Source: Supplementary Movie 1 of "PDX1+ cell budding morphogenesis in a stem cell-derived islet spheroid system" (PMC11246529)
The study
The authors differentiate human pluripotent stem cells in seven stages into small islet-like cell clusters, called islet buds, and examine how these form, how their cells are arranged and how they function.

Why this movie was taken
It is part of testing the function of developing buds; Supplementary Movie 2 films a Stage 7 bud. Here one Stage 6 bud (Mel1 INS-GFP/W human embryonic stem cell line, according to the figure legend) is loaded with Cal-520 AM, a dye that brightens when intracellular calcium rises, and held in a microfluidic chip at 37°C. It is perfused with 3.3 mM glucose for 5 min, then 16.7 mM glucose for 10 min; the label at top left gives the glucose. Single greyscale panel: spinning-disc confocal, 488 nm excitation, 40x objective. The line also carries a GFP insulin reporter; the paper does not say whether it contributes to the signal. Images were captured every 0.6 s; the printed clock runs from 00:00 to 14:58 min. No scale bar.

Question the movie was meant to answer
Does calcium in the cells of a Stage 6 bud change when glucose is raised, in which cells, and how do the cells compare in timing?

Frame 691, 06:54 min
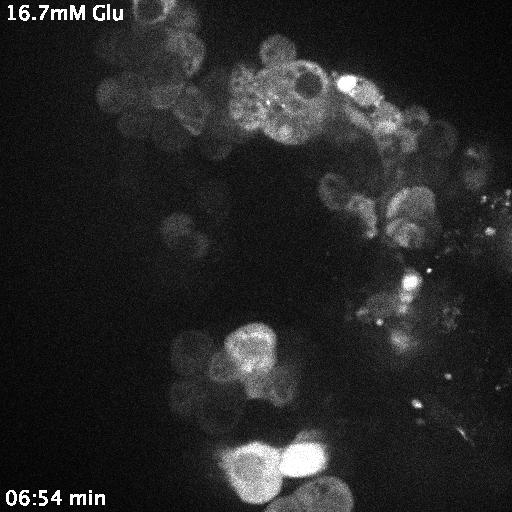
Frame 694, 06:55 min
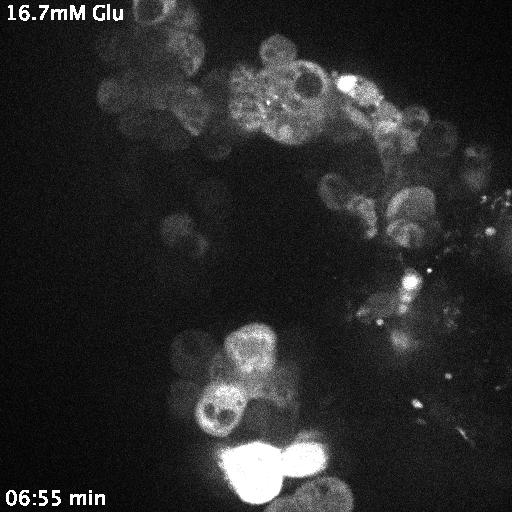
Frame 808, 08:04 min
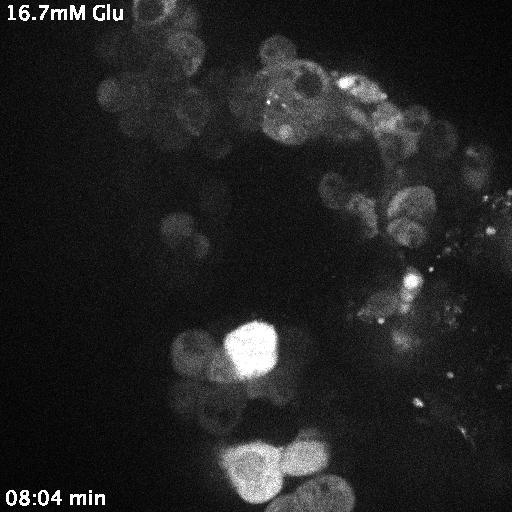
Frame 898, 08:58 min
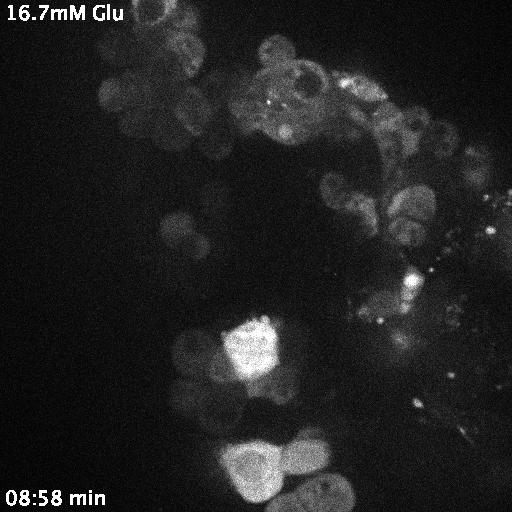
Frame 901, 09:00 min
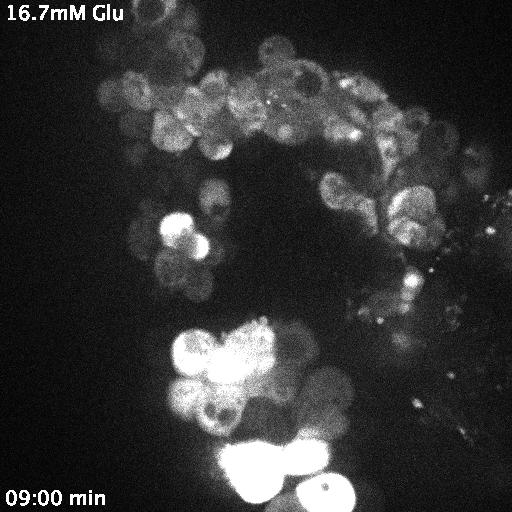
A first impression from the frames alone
Three neighbouring cells, silent at 3.3 mM, are recruited after the glucose step and then hold a plateau. Seen: the three cells stay near the limit of visibility for all five low-glucose minutes, through several events that involve their direct neighbours. The round cell first flares near 05:45 and the flank cell near 06:04; the inclusion-bearing cell fires strongly at 06:55. All three join the 09:00 event, and after 10:19 they level off well above their low-glucose signal, with the round cell still raised at 14:58. Known: the companion Stage 7 bud rises about 50 to 60 s after the label change, close to the round cell's first flare. Inference: a small adjoining group may already have glucose-coupled calcium entry inside a bud that mostly lacks it, so maturation may begin in local patches. Slow clearance after a strong event, or chance silence during a short baseline, could also explain it.

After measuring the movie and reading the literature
Three quiet cells fire after sugar rises
In one early lab-grown islet bud, three neighbouring cells show no calcium spikes for five minutes in low sugar, start firing about 45 seconds or more after the marked switch to high sugar and then stay raised for a few minutes, a pattern the paper already plots as its "Type 1" response.

What cannot be shown comes first. The film has no return to low glucose, no osmotic or drug control and no cell identities, so it cannot prove that these cells respond to glucose. The one test of chance that could be run did not exclude it.

What is seen is clear. In the single Stage 6 bud filmed, 3 of 3 named cells have no calcium event during five minutes at 3.3 mM glucose, while all nine other lower regions measured have at least one. The round cell then flares at 5:42-5:44, the flank cell at 6:04 and the inclusion-bearing cell at 6:56; all join at 9:00 and about 10:12-10:19. From 11 to 13 min they sit at 1.9-2.9 times their low-glucose signal. This shoulder decays: at the end only the round cell is clearly raised and the inclusion cell is at baseline.

A glucose effect is the most likely reading. Onset comes near the time at which the Stage 7 bud rises (5:51), and the trio forms 85 of the field's 133 strictly silent-then-active blocks, against 2 blocks in the reverse direction. Slow clearance is unlikely, because the larger 9:00 event fell with half-times of 18-36 s.

Several measurements count against a special patch. Shifting the trio's own events around the recording leaves the first five minutes empty 37% of the time, and the trio has no new spike in the last 4.8 min of high glucose. Five of seven trio onsets coincide with a large nearby cell that had already fired at low glucose (p = 0.011), and another neighbour fires at 5:35, just before the round cell. A third neighbour saturates and blebs from about 7:15. One neighbour held a raised signal at 3.3 mM. Cells at the right edge and upper left also become much more active after the switch. The 9:00 event may lie on a recording seam.

The paper already plots this. The Stage 6 'Type 1' trace in Fig. 3e matches the trio mean in 7 of 7 main peaks, in the early swell and in the decaying shoulder, and the text describes several response types per bud in ten buds per stage. Supplementary Fig. 10 has no calcium data. Ordered gain of glucose responses, with synchronized neighbours, is known in zebrafish islets (PMC6395064).

Verdict: observation confirmed; glucose coupling plausible; patchwise maturation untested and weakened. What remains new is only where three Type 1 cells sit in one bud. Mapping response types to position and hormone stain in many buds would be the test.

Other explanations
1. Recruitment by or shared drive with neighbours, with or without glucose (about 25%). For: 5 of 7 trio onsets fall within about 5 s of the large lower cell's (null mean 0.57, p = 0.011), and it fires slightly before the flank cell at 6:00; matches also above chance for the triangular cell (3 of 7, p 0.03) and the lower-right cell (3 of 7, p 0.02) (uncorrected for five neighbours). The triangular cell fired at 5:35, 8 s before the round cell. The top neighbour saturates for about 2 min and forms surface blebs from about 7:15. Against: these same neighbours fired in low glucose without a trio event (1 of 1, 5 of 5, 1 of 1); the 9:00 event may be a seam and helps every match.
2. Chance clustering of slow spontaneous bursts (about 15%). For: 37% circular-shift result and late silence. Against: largest such patch in the field, and 133 blocks versus 2 in the reverse direction.
3. Medium-change, flow or osmotic effect (about 5%): not excluded, no control filmed.
4. Slow clearance as the whole cause of the plateau (unlikely). Against: after the larger 9:00 event half-times were 36, 25 and 18 s, and a second bump rides on the plateau at 12:02. But the top neighbour held a raised signal at 3.3 mM from 3:00 to about 4:45, so a plateau is not specific to high glucose.
5. Drift, focus, bleaching or splice: do not explain three different first-onset times; a seam could affect the 9:00 event only.

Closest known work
Nearest: PMC11246529 (source, opened): same trace in Fig. 3e Type 1. Left as new: only where these cells sit in this one bud.
PMC6395064 (passages opened): living zebrafish; glucose-responsive beta cells per islet rise from 1.56 to 11.38, mantle to core, with three neighbouring cells shown synchronized. Same idea of ordered gain of function, with known cell type and many animals; differs in species and in vivo setting.
PMC5610262 (passages opened): zebrafish; older beta cells respond better and lie in a different region from younger ones.
PMC4390334 (passages opened): single-cell calcium with later hormone stain in mouse and human islets; human islets poorly synchronized. Has the identity step missing here.
PMC9428245 (passages opened): human iPSC Stage 7 aggregates with limited glucose-induced calcium change; no single-cell patches in the passages read.

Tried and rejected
- Chance test of silence: came out against certainty (p about 0.09; 37% by circular shift).
- Is the patch unique? Under the strict rule it holds 85 of 133 blocks; under looser rules other separated patches appear, so uniqueness is rejected.
- Are the trio independent of low-glucose-active neighbours? No: 5 of 7 onsets shared with the large lower cell.
- Correction to my first draft: the triangular neighbour fired at 5:35, just before the round cell.
- Saturation, bleaching, drift: do not produce the pattern. Seam at 9:00: left open.
- Slow clearance as whole cause of the plateau: unlikely.
- Literature searches: no direct match for patches in human stem-cell islets among the titles and openings returned.

